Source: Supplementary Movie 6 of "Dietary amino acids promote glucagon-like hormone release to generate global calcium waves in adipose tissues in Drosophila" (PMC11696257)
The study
The authors film calcium in the fat body (the fly counterpart of liver and adipose tissue) of Drosophila, and test what the hormone AKH, its receptor AkhR and gap junctions do in it.

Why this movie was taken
It compares living larvae, head at the top and tail at the bottom, kept under starved conditions. The fat body expresses the calcium sensor GCaMP5G (Lpp>GCaMP5G), shown in a linear false-colour intensity scale: dark blue is low, yellow to white is high. Four panels, left to right: Luc-i (control RNAi); Inx2-i (RNAi against the gap junction protein Inx2); AkhR-null (AKH receptor mutant); Akh-OE (AKH overexpressed in the fat body). The printed clock runs from 00:00 to 11:50, read as min:s, which gives about 5 s per frame over 143 frames. Scale bar 500 µm, taken from the matching figure.

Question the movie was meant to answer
Does calcium in the fat body change over time and along the body, and does this differ between the four genotypes?

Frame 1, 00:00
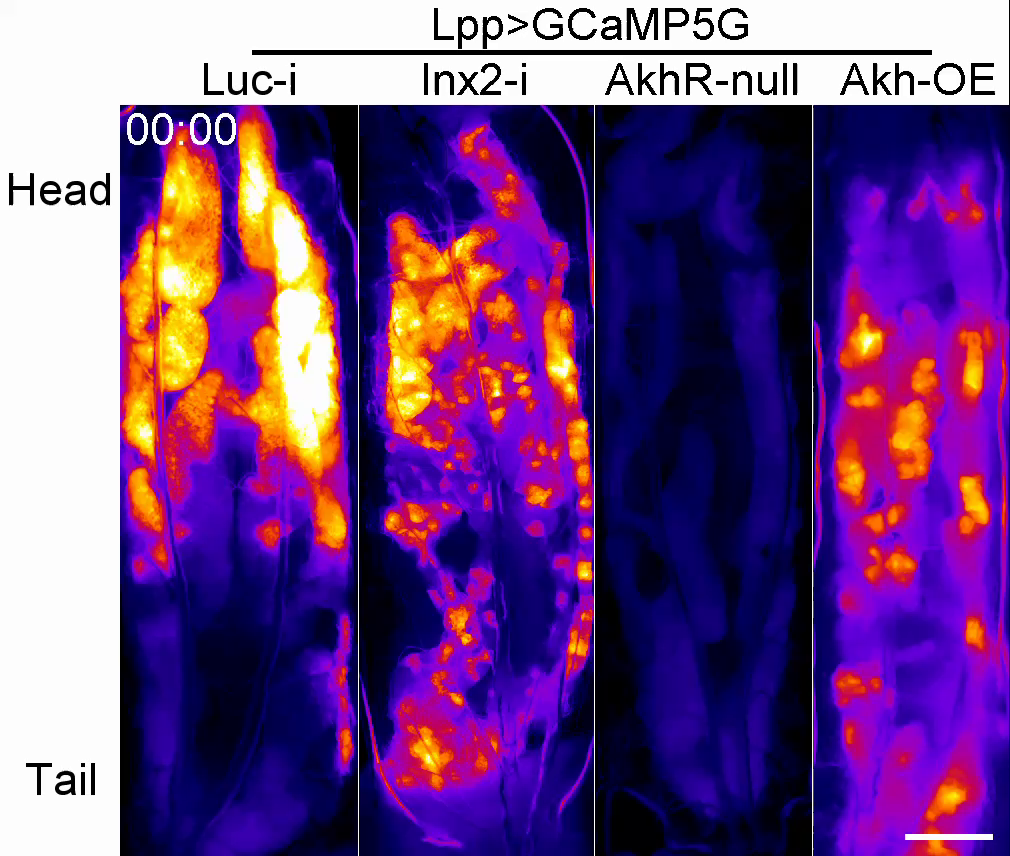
The larval fat body is made of lobed sheets of large adipocytes bathed in hemolymph, storing fat and glycogen. From other work, fasting makes neuroendocrine cells of the corpora cardiaca, near the brain, secrete AKH, the fly's glucagon-like hormone. AKH binds AkhR, a G-protein-coupled receptor (PMC8733639), and probably raises cAMP and cytosolic calcium through store release and calcium entry, to mobilise reserves. Inx2 channels join neighbouring adipocytes and could pass calcium or IP3 between them. The genotypes therefore test three things: hormone reception, cell coupling, and whether the hormone's source matters, since Akh-OE makes the fat body itself a source.

At this moment, the control's anterior lobes hold high calcium shared smoothly across many cells, while most posterior tissue is low apart from a lateral strip. The Inx2-depleted tissue is also active, but broken up: single cells and small groups with high calcium sit beside quiet neighbours right to the tail, as expected if cells respond without coordinating. The AkhR-null fat body is uniformly low, yet its tail lobes are about as bright as the control's quiet posterior tissue, so it appears to lack activity rather than resting signal. Akh-OE tissue has active clusters from head to tail, and the tissue between them is well above the control's quiet level, as continuous hormone exposure could cause, though stronger sensor expression would look the same. One frame cannot show whether the control's anterior domain is a travelling wave or a steady gradient.

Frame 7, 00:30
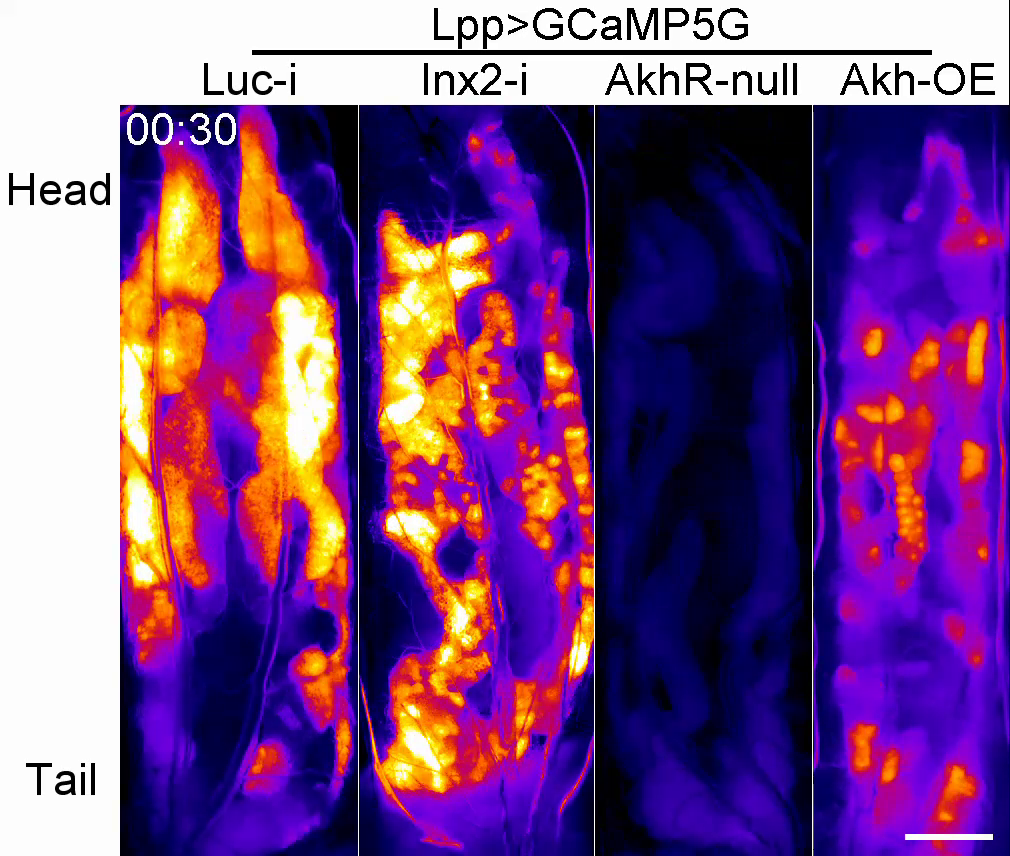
The control's anterior calcium domain is a travelling wave, settling the question left open at 00:00. Adipocytes at its rear edge switch on in turn, carrying the front several hundred micrometres tailward in 30 s (roughly 20 µm/s along one flank), while the foremost lobes begin to decline. Simple diffusion of a peptide would be slower over that distance, so cells probably relay the signal, or moving hemolymph carries AKH. A cluster near the tail also activates ahead of the main front, so the spread is not one continuous line.

Inx2-depleted lobes also rise: anterior ones peak by about 15-20 s and then ease, while tail tissue is still climbing. Quiet cells persist among active ones. A shared circulating cue could drive this without coupling, though residual Inx2 is possible.

AkhR-null lobes shift as the larva moves but stay low, so movement alone does not evoke calcium. In Akh-OE, scattered clusters rise and fade, and several in the anterior and mid-body creep headward, against the control's direction, so the hormone's normal source may help set which way activity travels.

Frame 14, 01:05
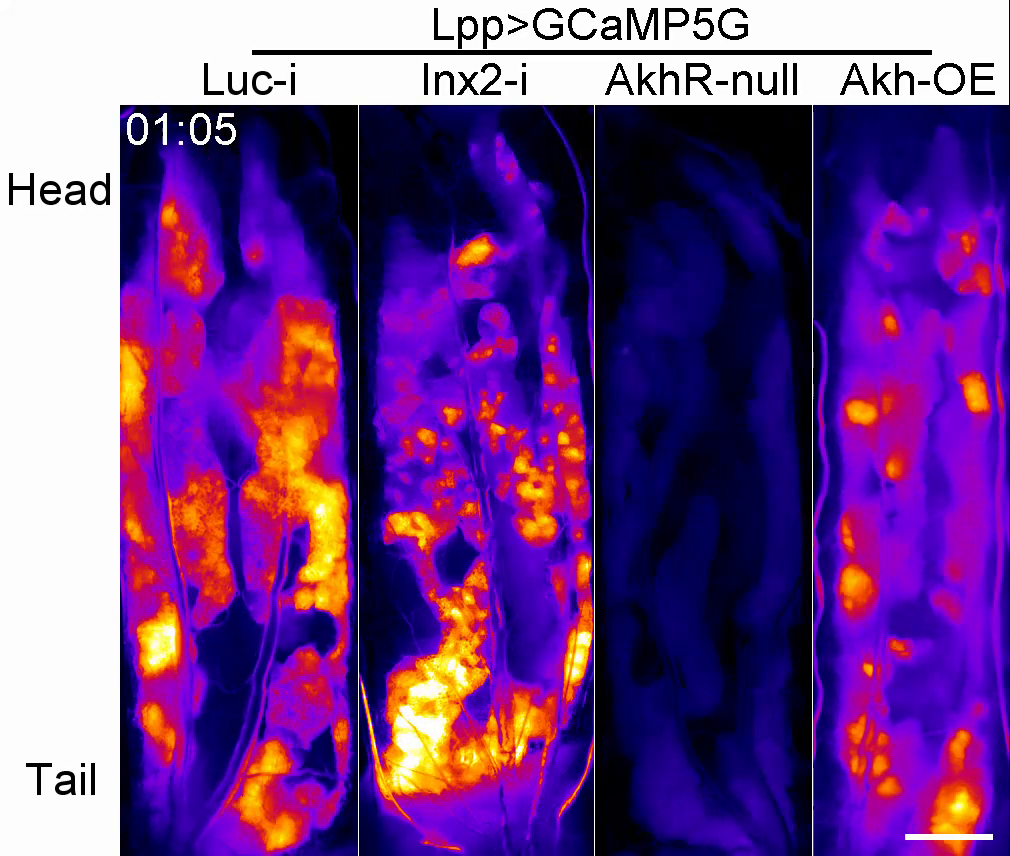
The calcium wave in the control has reached the tail, and the tissue behind it is recovering. Posterior lobes that were quiet at 00:30 are now active, while the foremost lobes have fallen back, one side sooner than the other. Each region thus makes a transient of tens of seconds. Pumps probably clear cytosolic calcium as AKH stimulation passes or its receptor desensitises; GCaMP cannot tell these apart.

The Inx2-depleted fat body follows the same order: its anterior sheet drops to low signal by about 01:00, as tail tissue climbs to its peak around then. That favours a cue travelling in hemolymph over gap-junction relay, although residual Inx2 remains possible. Coupling matters more for uniformity: mid-body cells fall out of step, leaving isolated active cells among quiet ones.

Akh-OE clusters keep turning over independently, the mid-body group fading while others rise along the flank and near the tail. AkhR-null tissue stays low throughout, consistent with the wave needing the receptor.

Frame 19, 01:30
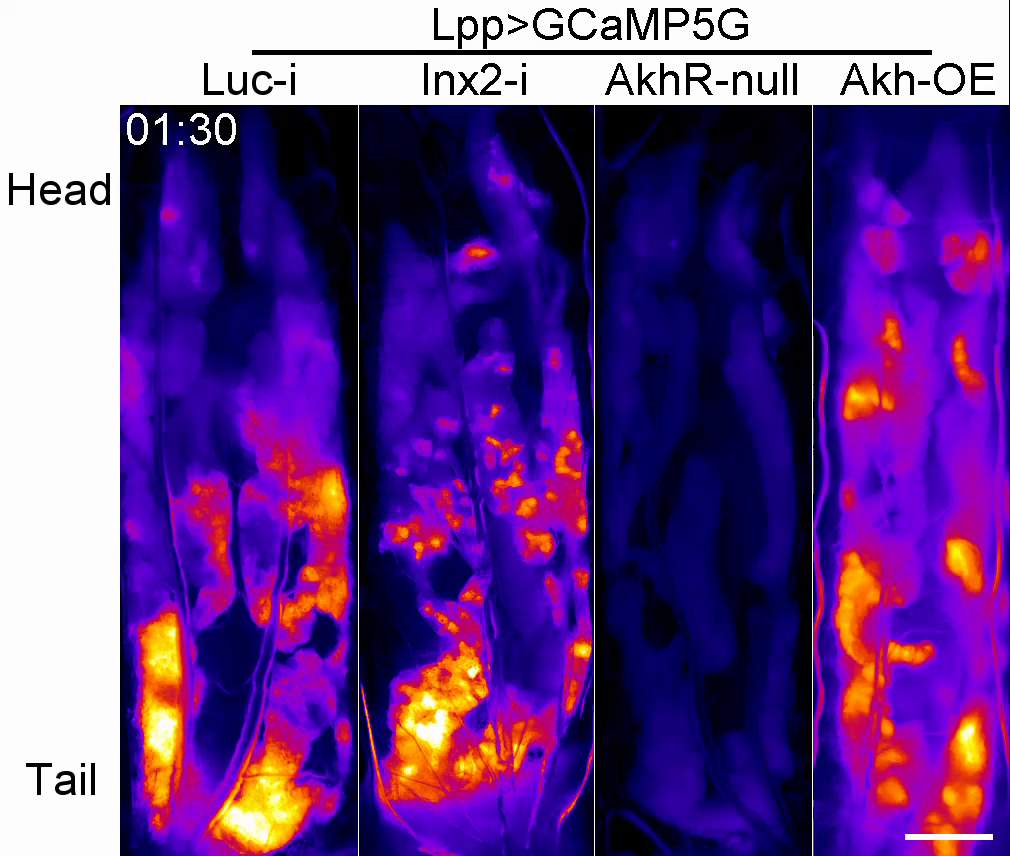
Recovery now sweeps down the control fat body behind the wave. Anterior and then mid-body adipocytes fall to low calcium, moving the trailing edge several hundred micrometres tailward in 25 s, while the last tail lobes are still rising, one flank lobe filling in tailward from its already active cells. Cells stimulated first recover first, as expected if a pulse of AKH passes or each cell's response shuts off after a set time. A patch beside the tail lobes dims early, so the order is not strict.

Inx2-depleted tail tissue is already declining while the control's still climbs, and mid-body cells switch off piecemeal, some staying high beside neighbours that have recovered. Coupling probably helps synchronise recovery too.

In Akh-OE, a flank cluster enlarges along its lobe and a new one appears opposite, so activity can spread locally, perhaps through hormone or intact junctions, without a body-long wave. AkhR-null lobes shift substantially but stay low.

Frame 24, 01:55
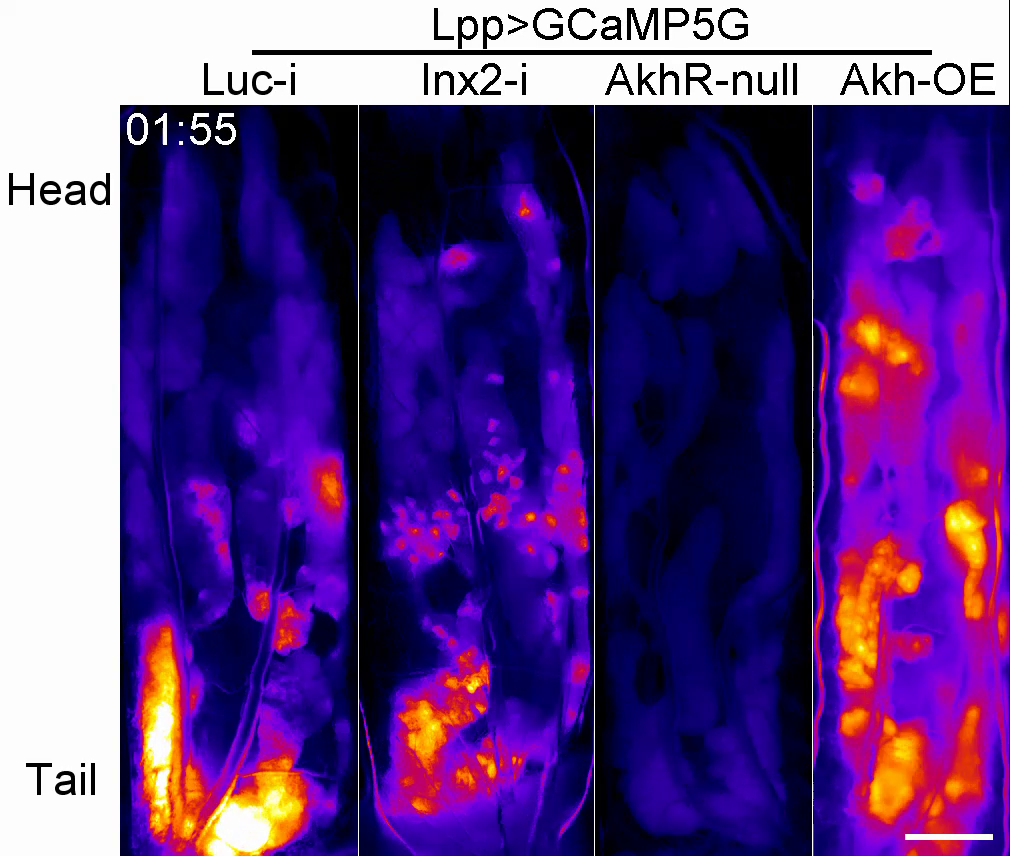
The control fat body is now near the end of its wave: most mid-body adipocytes have returned to low calcium, leaving a few shrinking patches, while the tail lobes pass their peak at about 01:40-01:45 and only the tail tip is still climbing. These tail cells were already active at 01:05, so their response lasts at least 50 s. Perhaps AKH lingers or accumulates posteriorly, or these cells clear calcium more slowly. The anterior lobes have not begun another rise.

In Inx2-depleted tissue, mid-body activity breaks down from small groups to scattered spots about the size of one adipocyte, and the tail sheet dims unevenly. Without normal coupling, each cell probably ends its response on its own schedule, whereas control patches fade more as blocks.

Akh-OE tissue moves the opposite way: flank clusters enlarge and merge, tail clusters grow and signal between them rises, although one anterior cluster fades. Sustained local AKH could keep re-exciting cells. AkhR-null lobes move considerably yet stay low.

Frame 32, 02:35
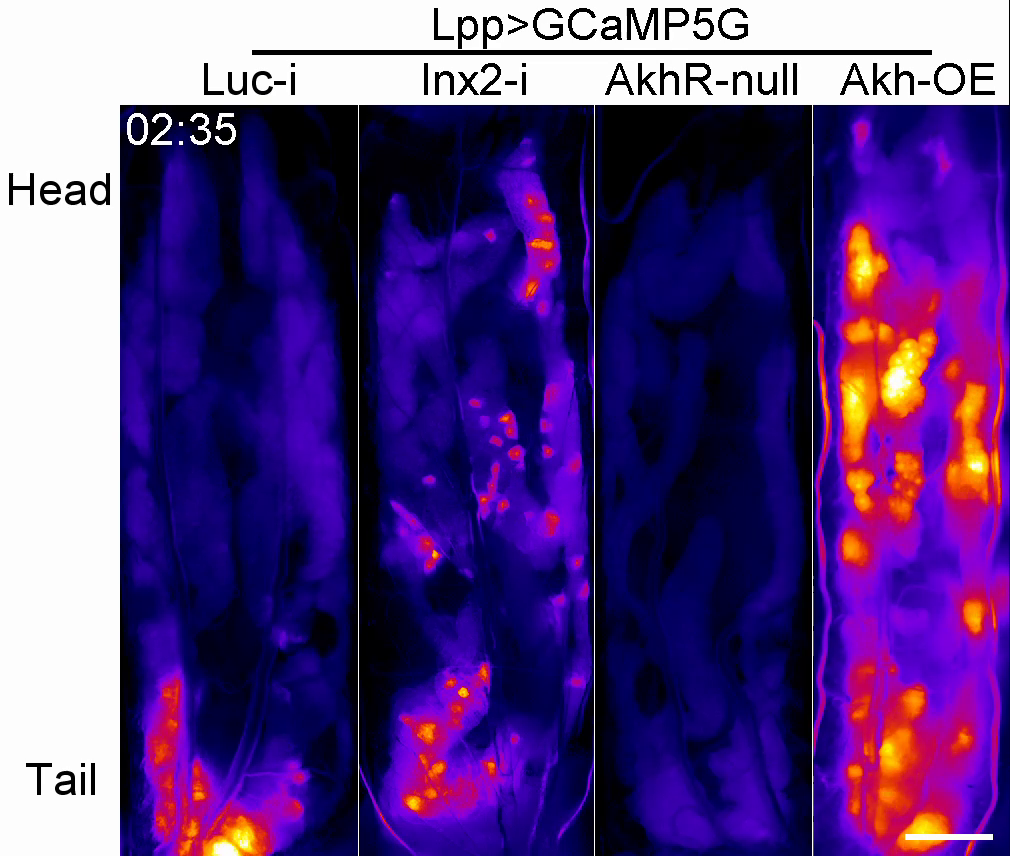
The control fat body is completing its first wave: the last mid-body patches return to low calcium, and recovery enters the tail, where one flank lobe quiets from its head end and breaks into small active spots. Anterior adipocytes have now been quiet for over a minute, so any next wave probably awaits fresh AKH or recovery from desensitisation.

Inx2-depleted cells re-enter activity sooner. A row of single adipocytes lights up along one anterior lobe while that lobe's other cells stay low, about two minutes after the earlier anterior peak. Mid-body and tail activity shrinks to scattered cells, some brightening again. Poorly coupled cells probably cannot share calcium or IP3 with quiet neighbours, which would otherwise damp lone firing.

In Akh-OE, several clusters shift headward by a few hundred micrometres while a trachea alongside stays put, suggesting short local waves against the control's direction. The tail cluster rises, then fades. AkhR-null tissue stays low.

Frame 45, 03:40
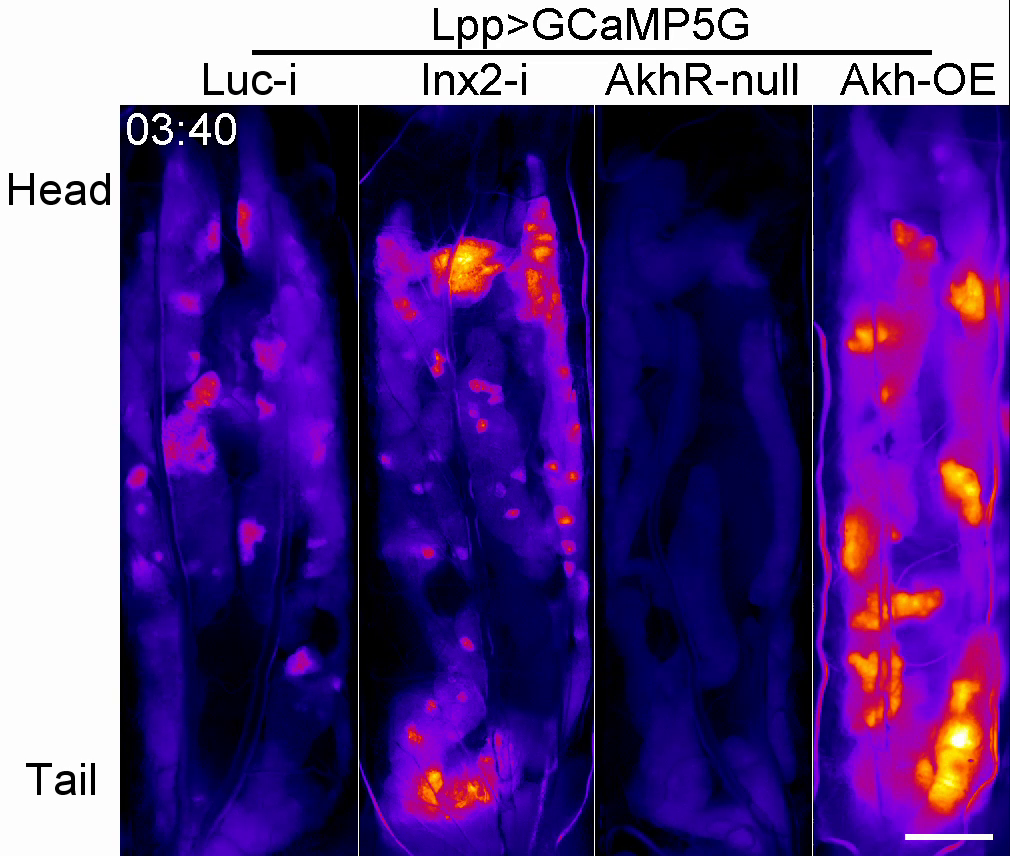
The control fat body ends one wave and starts its next round, this time from several scattered foci rather than a single head-end front. Tail lobes fall nearly quiet by about 03:10, as small spots appear in the mid-body. By 03:40 some have grown into multicellular patches, and the foremost lobes join after them. Renewed AKH probably triggers the most sensitive cells first, with junctions helping activity spread locally. Such small foci in coupled tissue weaken my idea that neighbours damp lone firing.

Inx2-depleted anterior tissue also re-enters activity: single cells in one lobe fill in to form a mostly active strip, then the bridge between lobes rises from about 03:20, and the opposite lobe begins. Regional recruitment therefore persists, while mid-body cells still fire individually.

In Akh-OE, mid-body clusters merge until about 02:55, then separate; anterior ones keep moving headward at roughly 10 µm/s, supporting local waves, while a tail cluster grows. AkhR-null tissue stays low.

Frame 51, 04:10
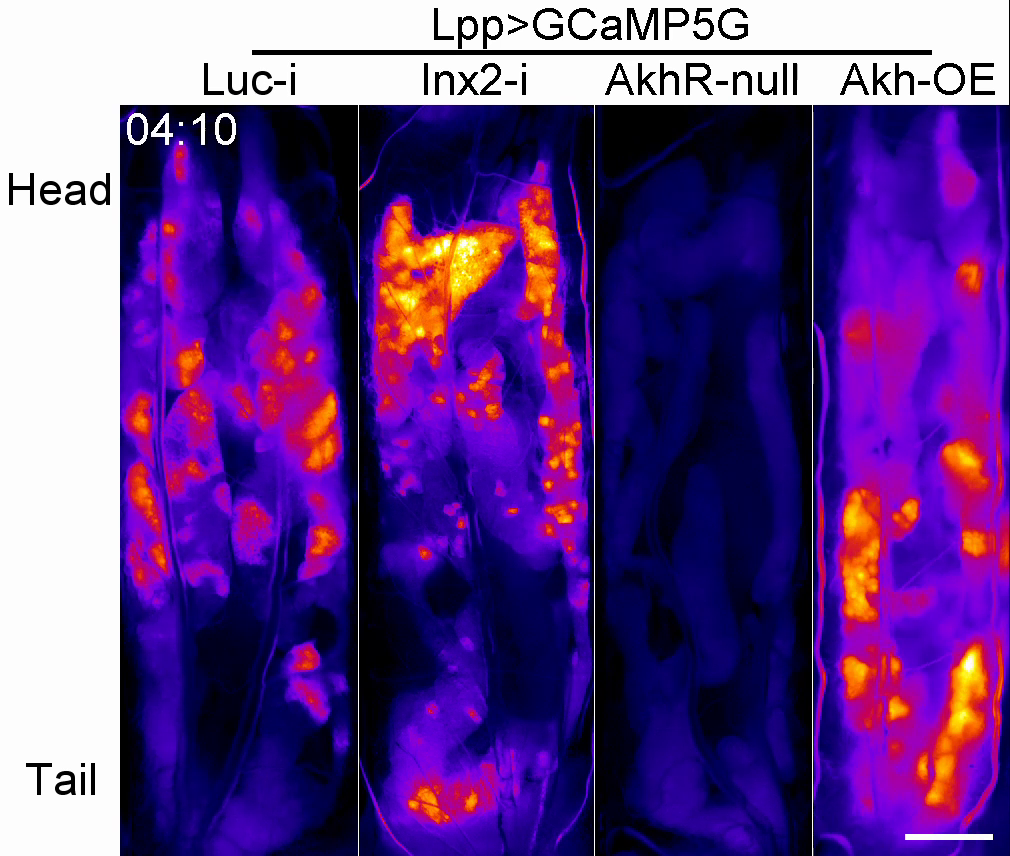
A second round of calcium activity is building in the control and Inx2-depleted fat bodies, and the depleted one is now the more orderly. In the control, mid-body foci on both sides strengthen and broaden together while several of the foremost spots fade. Apart from one flank cluster, the tail stays quiet. Simultaneous growth at distant sites suggests renewed circulating AKH acting on adipocytes of differing sensitivity, rather than one relayed front.

In Inx2-depleted tissue, the anterior bridge fills first, then the adjoining lobe from its head end, and then mid-body and flank cells farther tailward, as tail activity shrinks. This repeats the first wave's order about four minutes after the first anterior peak, further evidence that tailward spread does not need normal coupling. Rearward recruitment remains speckled, cell by cell.

In Akh-OE, anterior clusters fade while a flank cluster extends and the tail cluster lengthens headward, so local sites keep alternating. AkhR-null tissue stays low.

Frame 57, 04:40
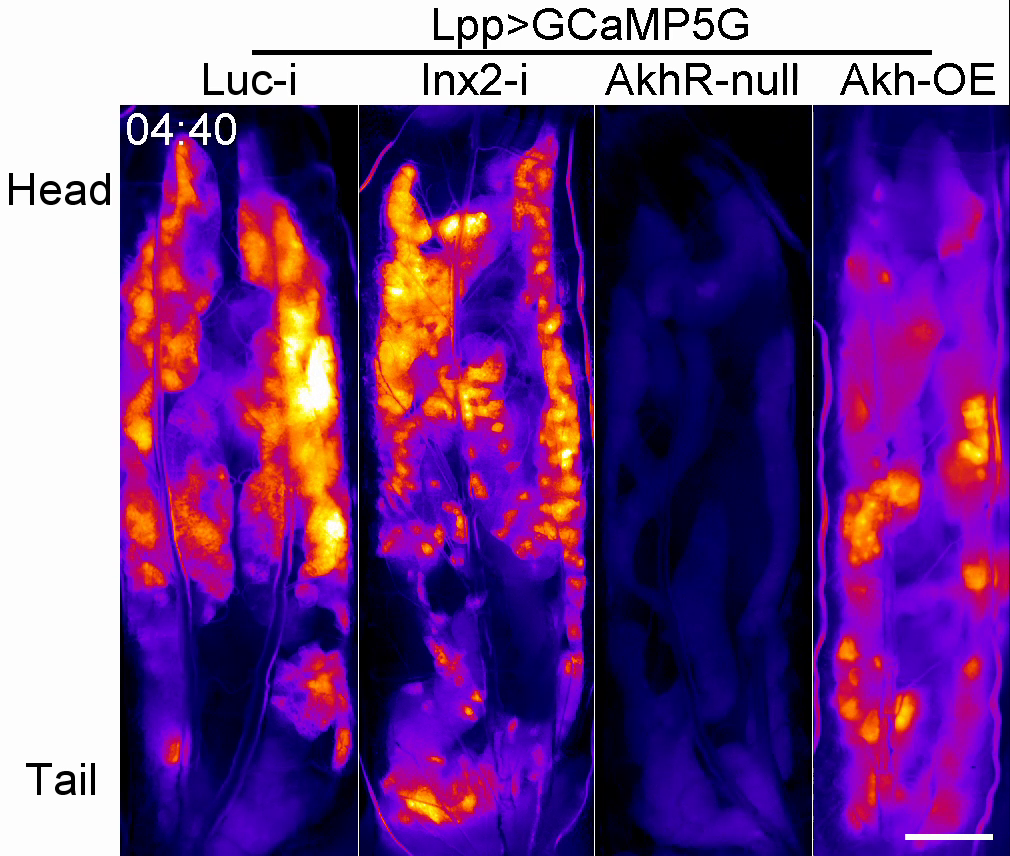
The control's scattered foci have now merged into broad active lobes, so its second round is a wide response, but not a repeat of the first head-to-tail wave. Mid-body adipocytes strengthen first, one flank brightening steeply from about 04:20 and still climbing at 04:40, and the foremost lobes follow, so the fading I noted there was only a pause. Cells between foci fill in, probably because circulating AKH brings less sensitive cells past threshold or because junctions share the signal. Most of the tail remains quiet, though its flank cluster widens.

Inx2-depleted tissue keeps the tailward order: from about 04:20 the bridge and one lobe's head end dim while cells several hundred micrometres tailward switch on. Both onset and recovery are travelling without normal coupling, still speckled at the rear.

In Akh-OE, the long tail cluster breaks up while two flank clusters shift headward, again against the control's direction. The AkhR-null lobes fold and shift; one very faint spot may be overlapping tissue, and signal otherwise stays low.

